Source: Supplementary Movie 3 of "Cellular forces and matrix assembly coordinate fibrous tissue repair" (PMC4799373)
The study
The authors build small 3D tissues of NIH 3T3 mouse fibroblasts in type I collagen, suspended between flexible cantilevers, cut a full-thickness hole in them with a microsurgical knife, and film what the cells and matrix do. Flat cultures with a gap serve as comparison.

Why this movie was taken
To set the two kinds of gap side by side. Left, "2D": a confluent fibroblast layer on a flat substrate, with an elliptical gap left by removing a pillar. Right, "3D": a wounded collagen microtissue. Greyscale transmitted-light images (apparently phase contrast), no fluorescent marker. No drug is named on the frames or in the caption; untreated is likely but not stated. The printed clock runs from 0.0 to 24.0 h; 49 frames, so about 30 min apart. No scale bar is visible.

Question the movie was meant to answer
How do the gap and the cells around it change over 24 h in each setting, and do the two settings behave alike or differently?

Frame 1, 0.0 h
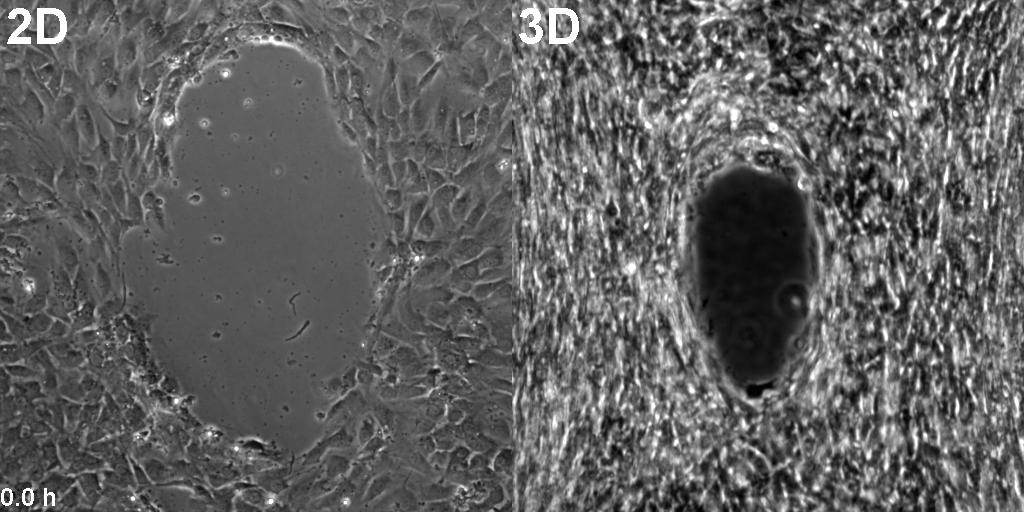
Fibroblasts crawl by pushing out actin-rich lamellipodia, gripping their substrate through integrins and pulling with actomyosin. In collagen, the same contractile machinery also drags fibres together, compacts the gel and puts the whole tissue under tension, and 3T3 cells can deposit fibronectin as new matrix. The two gaps therefore pose different problems. The flat layer keeps a continuous surface to crawl over, whereas the full-thickness cut has removed cells and collagen together, leaving fluid with nothing to grip. The experiment asks whether crawling, contraction of the rim, matrix assembly or some mix of these acts on each gap.

At the start, both gaps are open and uncrossed. In 2D, spread, polygonal to spindle-shaped cells stop at a ragged margin, with rounded, bright cells and debris along parts of it, probably damaged when the pillar came out; the exposed substrate carries only scattered debris. In 3D, densely packed cells and matrix run mostly along the wound's long axis, probably the line of tension between the cantilevers, and bend around the hole. Its rim is curved but still uneven, with a dim inner ledge and debris at the lower tip, as a fresh cut would leave. The curved arrangement would suit load being rerouted around the cut. Tension may have helped open and elongate the hole, since similar microtissue wounds first enlarge under pre-stress (PMC8060400), although the knife cut could also have set its shape.

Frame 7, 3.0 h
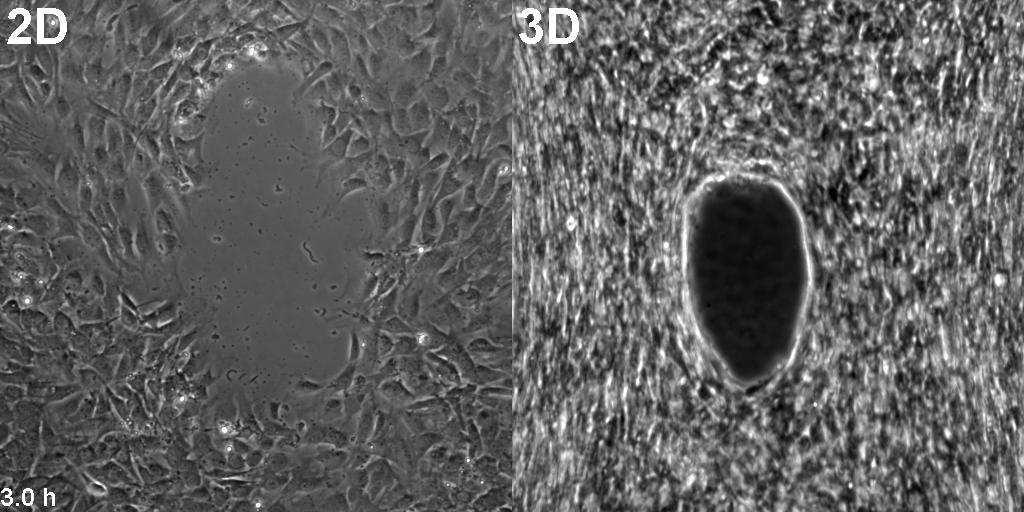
The flat layer has begun to close by crawling, while the 3D tissue contracts around a hole that closes little. In 2D, fibroblasts advance from most of the margin, clearly at the sides and lower end, and the gap loses nearly half its area, unevenly. Some extend thin processes onto the bare substrate ahead of their neighbours, a loose front that suits individual traction-driven migration better than a rim-wide purse string. Lost contact on the free side probably favours lamellipodia there.

In 3D, the open fluid keeps nearly its full width and shortens by roughly a tenth. The rim becomes a continuous, even contour within about 1.5 h and then sharpens. The flanking tissue already shifts toward the hole, by about a tenth of its width in total. The bright rim moves in with it, while the dim inner ledge disappears, so the dark opening hardly narrows. Cells are probably compacting the collagen of the whole tissue and pulling the rim taut by actomyosin, rounding off irregularities as tension along the tissue resists closure. The bright line alone cannot show an actin cable, since a thicker edge or a phase halo could produce it. No cells bridge the fluid.

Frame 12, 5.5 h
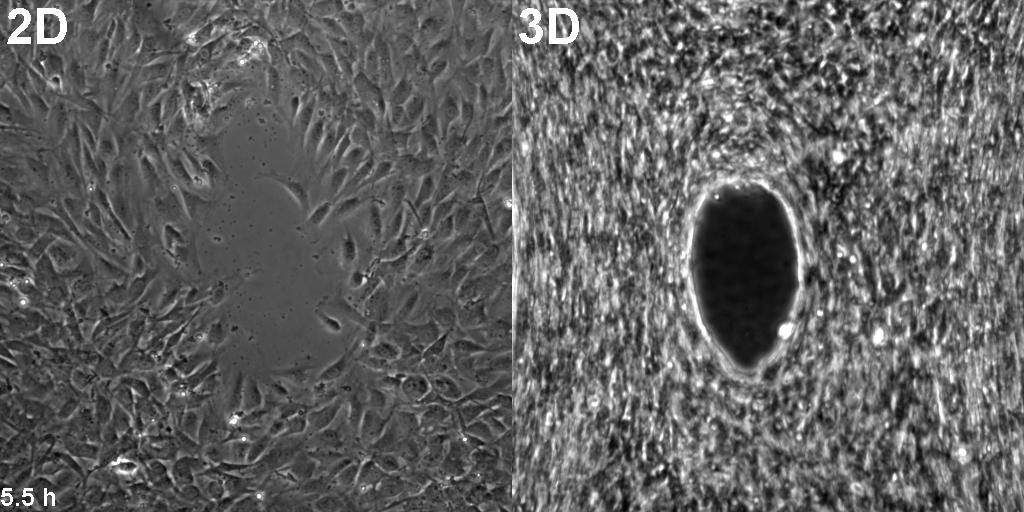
Both gaps are now closing, but their edges move differently. In 2D, fibroblasts keep invading as individuals: on the right flank, spindle-shaped cells point into the gap, one spreads a broad lamella ahead, and a few now sit partly or fully separated from the layer. Such scattering fits weak cell-cell cohesion, with each cell pulling on the substrate through its own adhesions, and leaves the front more ragged as the gap narrows.

In 3D, the hole shrinks gradually in both width and length, by roughly a tenth each, while its blunt upper end rounds towards an ellipse. The flanking tissue moves inward by nearly as much as the hole narrows, so contraction of the whole tissue across its width, rather than the rim alone, probably accounts for most of the narrowing. Tissue beyond the two ends does not converge in the same way. The shortening is therefore more local, through tangential contraction, cells circling the rim or fibronectin deposition. No protruding cells lead the way, and cells and matrix wrap around the rim in a broader tangential band. A bright, rounded cell on the lower rim from 5.0 h may be dividing or dying.

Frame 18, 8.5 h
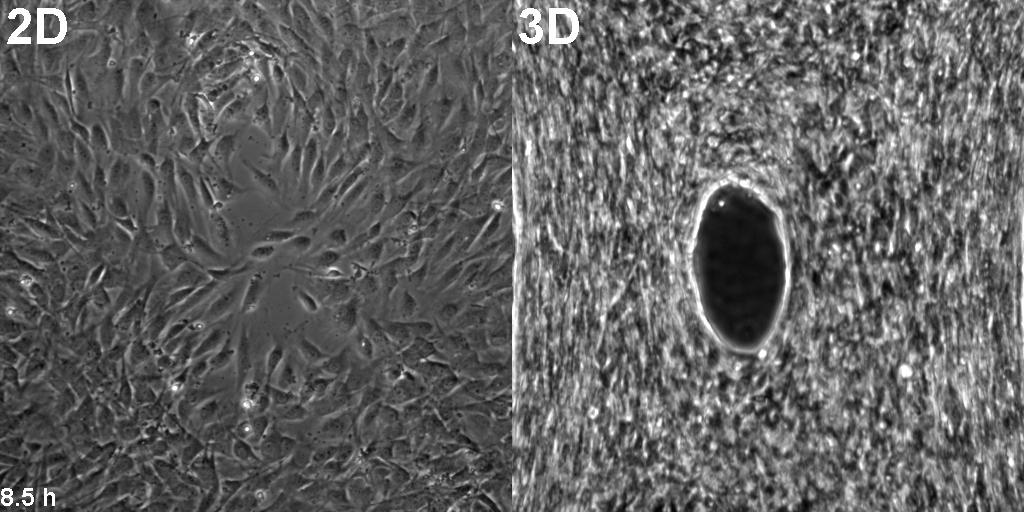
The flat layer has now bridged its gap, whereas the 3D tissue is still shrinking its hole from the rim. In 2D, a cell from the left flank sends a long process over bare substrate by about 6.5 h, and spindle-shaped cells from both flanks converge at mid-gap from about 7.5 h. By 8.5 h they split the opening into two pockets. Surrounding cells point radially inward, as expected if each polarises toward free space and pulls itself in. The pockets should fill by the same crawling.

In 3D, the hole loses about a sixth of its width and a seventh of its length, the length almost entirely from its lower end. The flanking tissue still moves inward, but by only about half as much as the hole narrows, so local advance of the rim now contributes too. Tissue beyond the lower end scarcely moves with the rim, which points to cells or matrix being added there. No cells cross the fluid. At 7.5 h a second contour cuts the upper right shoulder, which then straightens, possibly cells and new matrix stretched as a chord across the curve. Both outer sides of the tissue are in view by 8.5 h, consistent with contraction narrowing the whole strip. The bright rim cell is gone by 6.0 h; division followed by respreading, or detachment, remains possible.

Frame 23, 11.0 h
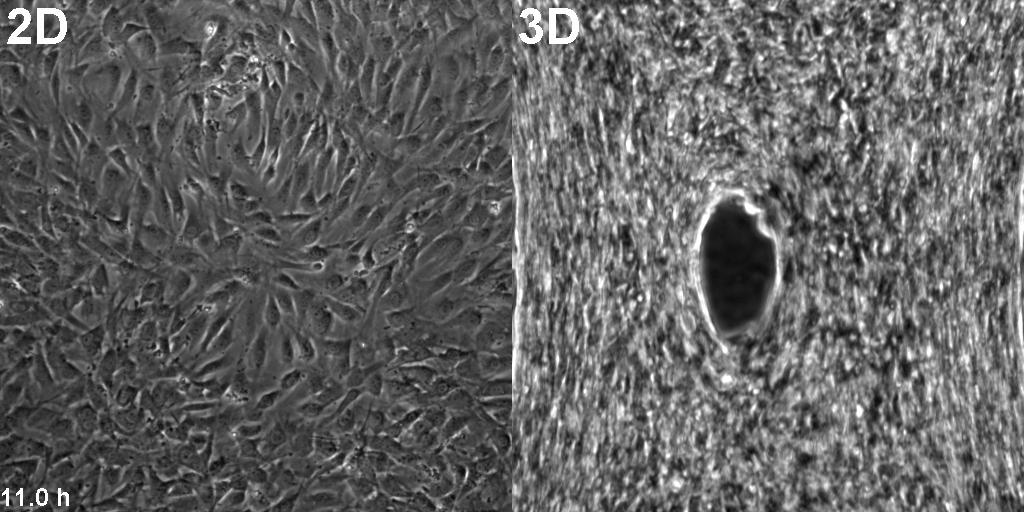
The flat layer finishes closing its gap, while the 3D tissue still has an open hole. In 2D, fibroblasts crawl into both pockets and leave no clear bare substrate by about 10 h. They remain spindle-shaped and point toward the closure site, so the layer keeps a radial imprint of migration. Brief pairs of rounded cells look like divisions. One at 9.5 h lies outside the former gap; two at 10.5 h lie within its footprint, but only after it was covered, so crawling probably did most of the filling.

In 3D, the hole loses roughly a sixth of its width and a fifth of its length. Inward movement of the flanking tissue has slowed and matches only about a third of the narrowing, so the rim is now advancing mostly by local change. A rounded cell appears at the upper right rim by 9.0 h, shifts along it, and by 11.0 h is replaced by an irregular, bright ledge, perhaps through respreading or division. The shoulder beneath bulges inward, which a uniform purse string would not predict; local cell movement or matrix addition probably contributes. At the lower end, a faint film-like fringe at 11.0 h may be thin new tissue spanning the curve.

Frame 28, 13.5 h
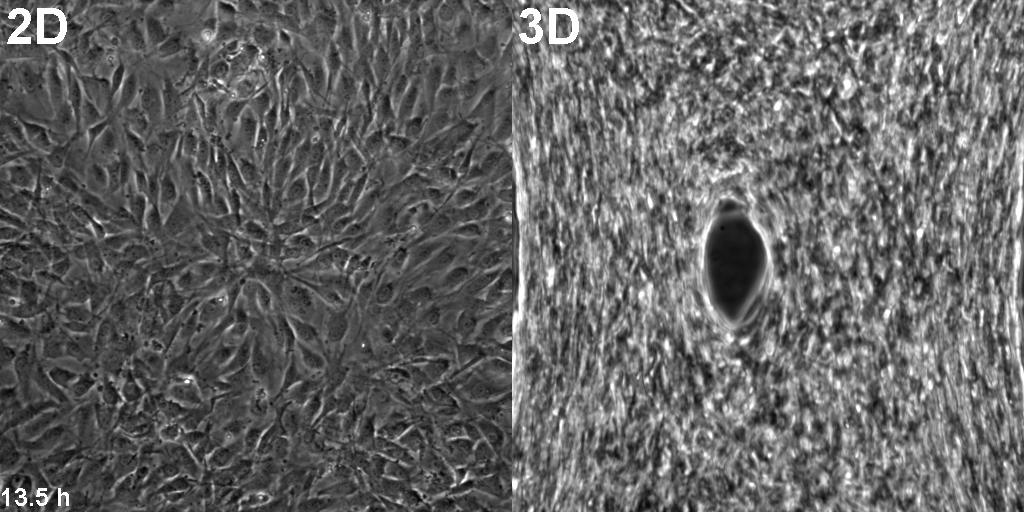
The 3D tissue now closes its hole partly from the ends, by spanning the narrow curves with thin material, while its flanks keep moving in. The hole loses about a fifth of its width and length and becomes lens-shaped. A thin sheet appears across the upper end from about 12.5 h and by 13.5 h leaves a small dark pocket behind it. Fine, nearly parallel strands line the lower right flank, strengthening the earlier reading of the lower fringe as new tissue. Stretched cells and newly assembled fibronectin, held taut as chords, could produce both, though phase contrast cannot identify the material. Tangential contraction probably continues alongside. The irregular ledge gives way to a rounded cell at 12.0 h, which then flattens into a smooth rim; respreading is likely, but division or loss remains possible.

The 2D layer stays closed. Its spindle-shaped fibroblasts still converge on the closure site, some overlapping with long processes, so filling the gap has not quickly erased their migratory alignment.

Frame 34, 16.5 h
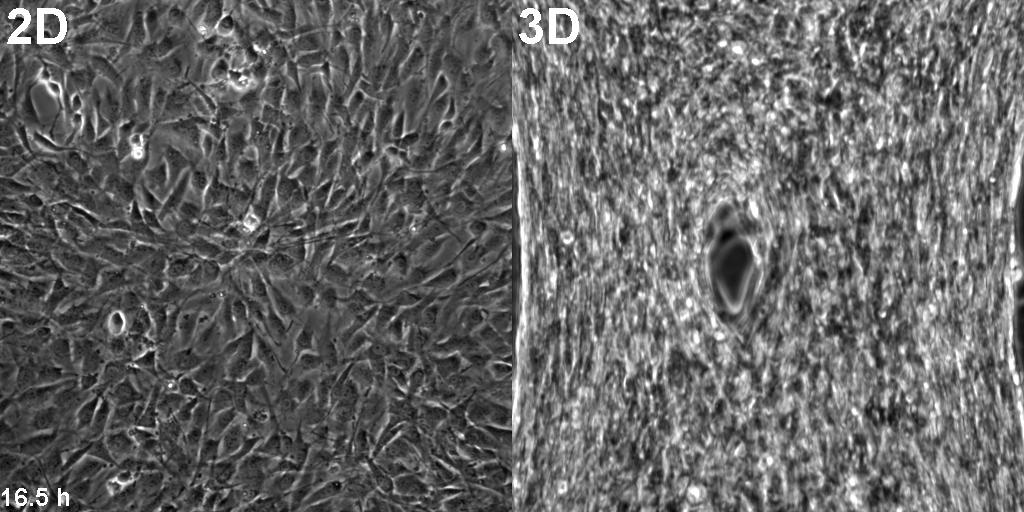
The 3D tissue is now closing mainly by building new material inside its hole rather than drawing the old rim inward. The uncovered opening loses nearly a third of its length and about a quarter or more of its width, while the former outline stays visible around it. The upper pocket seen at 13.5 h persists behind its sheet and turns grey from about 15.5 h, as expected if the enclosed space fills. Another band crosses further down from about 15.5 h, with its own dark pocket behind it, and by 16.5 h that area too is partly filled. Along the lower right flank, a straightened, angular inner edge stands clear of the old rim, as expected of taut chords of cells and probably fibronectin. Purse-string tightening alone would not produce this layering. The tissue's waist also keeps narrowing slowly, so bulk contraction continues.

The 2D layer stays closed over the original gap, its radial pattern loosening but still visible. Scattered rounded cells may be dividing or detaching. A smooth oval clearing far from the closure site at 16.0 h could be local retraction or one very flat cell.

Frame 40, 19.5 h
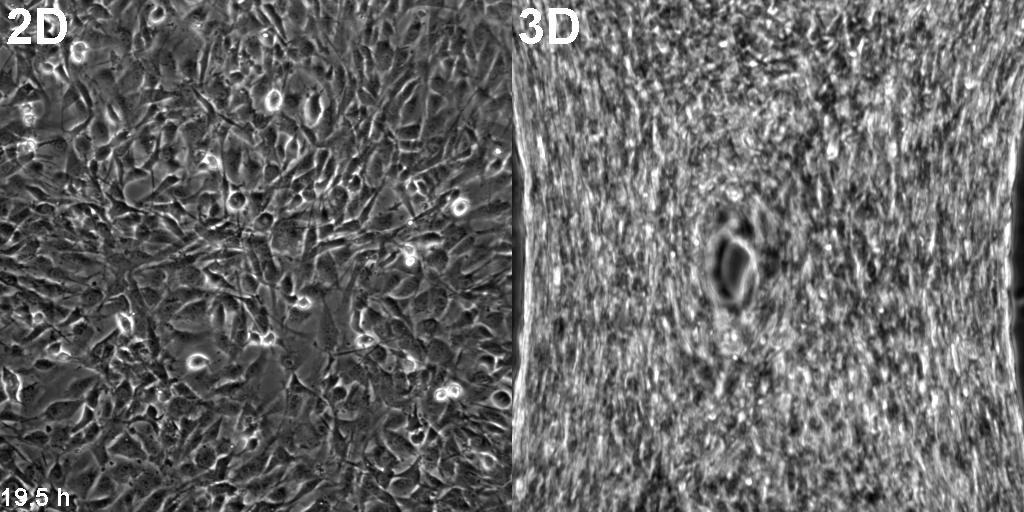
The 3D tissue now adds a further layer along one flank and consolidates those it built earlier, while the uncovered opening shortens by about a fifth. From about 17 h a thin contour runs inside the left flank and leaves a dark crescent behind it, which persists at 19.5 h. Stretched cells and probably fibronectin, held as a chord along that side, would explain it, so layering is no longer limited to the ends. The space behind the earlier upper bands fills with mottled tissue by about 18 h, the lower right strands partly blend into their surroundings, and the older outline below the opening fades, as expected if cells populate and thicken a provisional sheet. By 19 h another contour crosses the upper end beside a small dark pocket. The opening also grows paler, which a thin film would explain, although blur from its nearby edges or a focus shift could contribute. Slight further narrowing of the waist suggests that contraction continues.

In 2D, the original gap stays filled. Rounded cells become more numerous from about 17 h, and a few paired ones suggest division, though others may be detaching. The clearing noted at 16.0 h has largely gone, but smooth patches develop below the closure centre from about 17.5 h; they could be very flat cells or local retraction.

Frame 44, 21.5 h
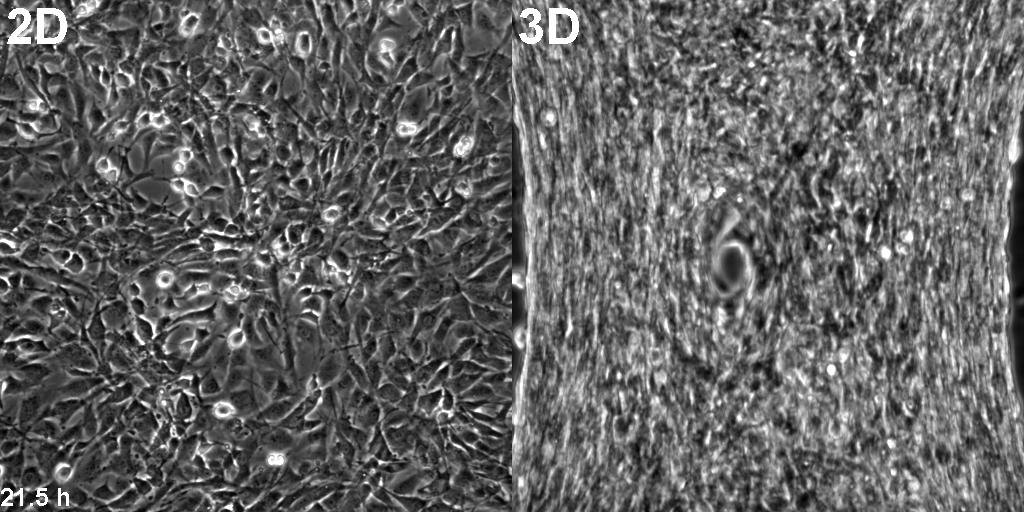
The 3D tissue is filling both the upper end and the left side of its hole, leaving a smaller, rounder opening. The dark pockets behind the contours seen at 19.5 h persist at 20.0 h, then mostly turn grey by 20.5 h, with a remnant at the lower left. The opening meanwhile loses roughly a quarter of its length. By 21.0 h a tapered strand lies in the filled upper end, possibly a stretched cell. This repeats the earlier sequence in which cells and probably fibronectin first span a curve and then thicken the span, although purse-string tension could help round the remaining rim. The waist narrows only slightly, so bulk contraction probably contributes little to this step.

In 2D, the original gap stays filled, but the layer still remodels. Cells up and left of the closure site draw apart around a smooth patch by 21.0 h, with thin processes stretched across it, which favours local retraction over one flat cell. Paired rounded cells elsewhere suggest continuing division; other rounded cells may be detaching.

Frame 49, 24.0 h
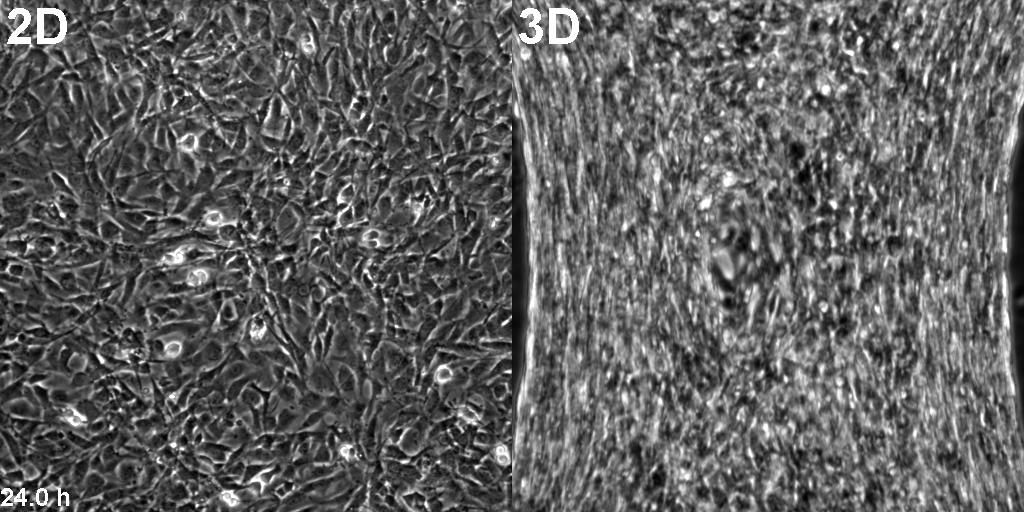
The 3D tissue all but closes its hole, filling the last opening from its edges. The opening becomes a flat-topped oval by 22.0 h and a small, angular, downward-tapering shape by 22.5 h, with a dark pocket just beyond its lower tip. Its outline changes little until 23.0 h, but its interior pales. By 24.0 h only a small, smooth patch remains amid mottled tissue. Straight, angular edges again suit cells and probably fibronectin spanning corners better than an even purse string alone. The waist barely changes, so local filling probably dominates. The patch could be a thin film or a residual hole, and phase contrast cannot show whether the repair is full-thickness. Cells there remain less aligned than in the flanks.

In 2D, the gap stays filled. Fibroblasts re-cover the upper-left patch and largely the shifting patches below the centre, supporting reversible local retraction. A cluster of rounded cells at 22.0 h gives way to flatter cells, suggesting respreading, possibly after division.

Overall, individual crawling covers the flat gap by about 10 h, whereas the suspended tissue needs contraction and probably new matrix over about 24 h; different starting gaps limit comparison of rates.

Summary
NIH 3T3 fibroblasts close gaps by crawling, by contracting and probably by assembling matrix; the surface available to them sets the mix. On the flat substrate, cells advanced individually and halved the gap's area, roughly, by 3 h. They bridged it by 8.5 h and covered it by about 10 h, leaving a radial pattern that later loosened.

In the suspended tissue, cells had nothing to grip across the fluid. The rim became even within about 1.5 h, and the flanking tissue converged from the start, fastest over the first 5 to 6 h. The hole lost about a tenth of its length by 3 h, then narrowed too. Its ends advanced without matching movement of the tissue beyond them, as local filling would. Thin spans crossed the lower end from about 11 h and the upper end from about 12.5 h, then a layer lined one flank from about 17 h. These filled in until a small smooth patch remained at 24 h.

Cells and fibronectin are the likely material, though neither can be identified here. In companion movies, fibronectin-like fibrils and nuclei enter a hole's curved end, and a collagen-free gap narrows by about a third but keeps most of its length as nuclei fill it. There, contraction narrows the wound while cells fill it without much new collagen.

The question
The movie answers the descriptive question clearly: the two gaps behave differently. The flat gap narrows unevenly behind scattered, inward-pointing cells (5.5 h) and is filled by about 10 h, when the 3D hole is still open. The 3D rim moves as a continuous, tangentially wrapped edge (5.5 h), then gains inner layers (11 to 19.5 h) and nearly closes (24.0 h).

It answers the mechanism only partly. Bulk contraction is supported by the converging flanks, but actomyosin, fibronectin and full-thickness repair are not shown, and crawling around the rim is not excluded. With one example of each and different starting gaps, closure rates cannot be compared fairly.

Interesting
1. The 3D tissue spans its tight ends first (11 to 16.5 h) and a flank only later (about 17 h). Curvature may guide where cells stretch across and add matrix; fibroblasts filling scaffold pores are well described as tensioned chords (PMC3764044). The order is moderately sure, its cause uncertain. Test: cut holes of different shapes, image labelled fibronectin and actin, and inhibit fibronectin assembly.

2. Contraction and filling seem to act along different axes and at different times. Inward movement of the flanks matches most of the narrowing from 3 to 5.5 h, about half to 8.5 h and about a third afterwards, while shortening after 3 h is almost wholly local. I hold the movement with good confidence and its cause with moderate confidence, because an unwounded tissue might narrow too. Test: measure cantilever force and tissue strain in wounded and unwounded tissues, with timed myosin inhibition.

3. After closure, the flat layer opens smooth patches (about 16 to 21 h) that largely re-cover, while rounded cells become more numerous from about 17 h. Weak cohesion under traction, crowding, or rounding for division could open them. Retraction is fairly likely, the link to rounding speculative. Test: membrane and nuclear labels, traction microscopy, and a division block.

